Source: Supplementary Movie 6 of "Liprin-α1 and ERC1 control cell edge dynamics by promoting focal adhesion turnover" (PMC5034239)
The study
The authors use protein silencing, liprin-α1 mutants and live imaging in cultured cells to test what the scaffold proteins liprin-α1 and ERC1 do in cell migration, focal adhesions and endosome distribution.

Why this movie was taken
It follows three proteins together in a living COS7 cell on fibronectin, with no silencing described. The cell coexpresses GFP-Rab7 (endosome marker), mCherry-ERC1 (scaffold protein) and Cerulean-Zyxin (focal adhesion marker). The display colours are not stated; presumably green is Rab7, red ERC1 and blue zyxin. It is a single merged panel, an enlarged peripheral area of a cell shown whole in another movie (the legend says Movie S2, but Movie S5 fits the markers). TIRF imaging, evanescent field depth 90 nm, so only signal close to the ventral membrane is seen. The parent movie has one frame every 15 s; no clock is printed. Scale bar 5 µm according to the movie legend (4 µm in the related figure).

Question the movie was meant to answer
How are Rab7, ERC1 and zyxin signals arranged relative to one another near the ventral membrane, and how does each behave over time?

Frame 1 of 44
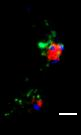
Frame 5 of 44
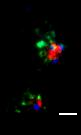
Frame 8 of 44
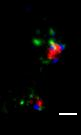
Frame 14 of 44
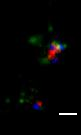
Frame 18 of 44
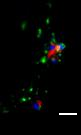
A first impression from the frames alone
Rab7 becomes more concentrated on ERC1 while the ERC1 patch shrinks. Measured in the earlier notes: the share of nearby Rab7 inside the ERC1 outline rises from about a quarter (no more than in displaced outlines) to more than half in the last two minutes (about a tenth in displaced outlines), although the outline gets smaller. Seen: the patch is almost free of internal Rab7 at first, with the big endosome outside it, and ends as a narrow band largely overlapped by Rab7. A shrinking target should lose overlap by chance. Inference: either the remaining ERC1 is the fraction that retains endosomes, or endosome arrival accompanies ERC1 loss. Loss of bright endosomes outside the patch also raises the share without any new attraction.

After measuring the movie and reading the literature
Endosomes later overlap one dimming ERC1 patch
In one patch at the edge of one cell, ERC1 dims mainly in the first third of the movie and Rab7 endosomes line up with what is left mainly in the last third, but the total Rab7 inside the shrinking outline does not rise, and much of the increase in its share comes from bright endosomes leaving the surroundings.

ERC1 is a scaffold near focal adhesions; Rab7 marks late endosomes that may take in integrins there. The first reader reported Rab7 becoming concentrated on an ERC1 patch as it shrank. This concerns one patch in one cell.

What cannot be tested comes first. No raw channels cover the beginning and end, and no second cell carries ERC1 with Rab7. Movie 5 is the same cell at Movie 6 frames 16-29. Total Rab7 in the shrinking outline does not rise (7538 to 7280; t=0.19), one of the reader's own refuting conditions. The share rises from 0.28 to 0.42, passing one half only with a fixed early footprint, while Rab7 outside halves.

What is seen: the remaining ERC1 is covered more. Rab7 per ERC1 pixel rises from 38 to 73 as displaced outlines fall from 34 to 12. The true position ranks in the top 5% of shifts in 15 of the last 22 frames against 1 of the first 22. In the fixed footprint Rab7 rises 36%, mostly in the last quarter. GFP bleed-through of about 10% is too small to explain this.

Timing: most ERC1 is gone by frame 15, with partial return by frame 22; overlap grows from about frame 27. Endosome arrival therefore did not cause the main loss. After detrending, the two signals are inversely related (-0.51, p=0.002), which goes against my reading that they are unrelated, so I lowered it to about 55%. It is post hoc and from one patch.

Elsewhere the result is mixed. The lower patch also gains Rab7 per pixel but not in total, and its excess over all displaced outlines holds only in frames 10-35. Of 6 other-time-window patches losing ERC1 in Movie 5, 3 gained relative Rab7, and across 62 tiles the relation is opposite in sign. Movie 6 also overstates both ERC1 change and Rab7 share relative to Movie 5.

The paper calls ERC1 platforms relatively stable and Rab7 mobile, with partial overlap. Fig. 7b shows the smaller patch and late overlap without comment; Fig. 7a and S5-S6 add no time course. The nearest other opened work has RAB6 carriers arriving at ERC1-rich sites near adhesions. What remains new is a small one-patch timing observation. Cause and mechanism, including retention of endosomes by surviving ERC1, are untested.

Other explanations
1. Coupling with ERC1 loss first: surviving ERC1 retains endosomes, or thinning lets them in (about 20%). For: alignment, inverse correlation, Rab7 slightly later. Against: one patch, few arrivals, weak same-frame preference (70 vs 67), tile correlation of opposite sign.
2. Endosome arrival drives ERC1 loss (about 4%). Against: red sum is down to 19.3k at frame 15, before the Rab7 gain.
3. Mainly display, focus or bleaching (about 20%). For: Movie 6 inflates share and ERC1 change; sharpness jumps at frames 15-16 and 37-38. Against: top-100-pixel and fixed masks also rise; whole-cell red in Movie 5 falls only about 5% over 14 frames. Bleaching at the movie's two ends is unmeasured.
4. Bleed-through (about 1%): about 10% GFP into red; ERC1-bright pixels early have G about 37.

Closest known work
Nearest, opened: PMC5034239, the same movie; partial colocalization and mobile Rab7 near stable ERC1. Left as new: only that, in one patch, overlap per ERC1 pixel rises late, after ERC1 has dimmed.
PMC6605799 (opened, selected passages): ELKS/ERC1-rich zones near adhesions receive RAB6 carriers; different Rab, no patch shrinkage.
PMC12718634 (opened, selected passages): cites ERC1 promoting integrin internalisation with Rab7; no such time course in the passages read.
PMC6753080 (opened by keyword) and PMC13703789 (opened by keyword): no relevant Rab7/ERC1 passage.
PMC7360120, PMC10267580 (abstracts only): ELKS1 captures Rab6 cargo.

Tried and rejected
Rejected: bleed-through as main cause; bleaching as sole cause in frames 16-29; repeated frames (all differences above 1.2); endosomes-first timing. Corrected: I first said cross-correlation gave no link and that the lower patch clearly failed; checks show an inverse link and a mixed lower patch. Caution: shift ranks favour true positions because rightward shifts leave the cell; the same bias applies early, when 0 of 9 frames pass. First registration of Movie 5 was coarse (r 0.67), refined to 0.89.

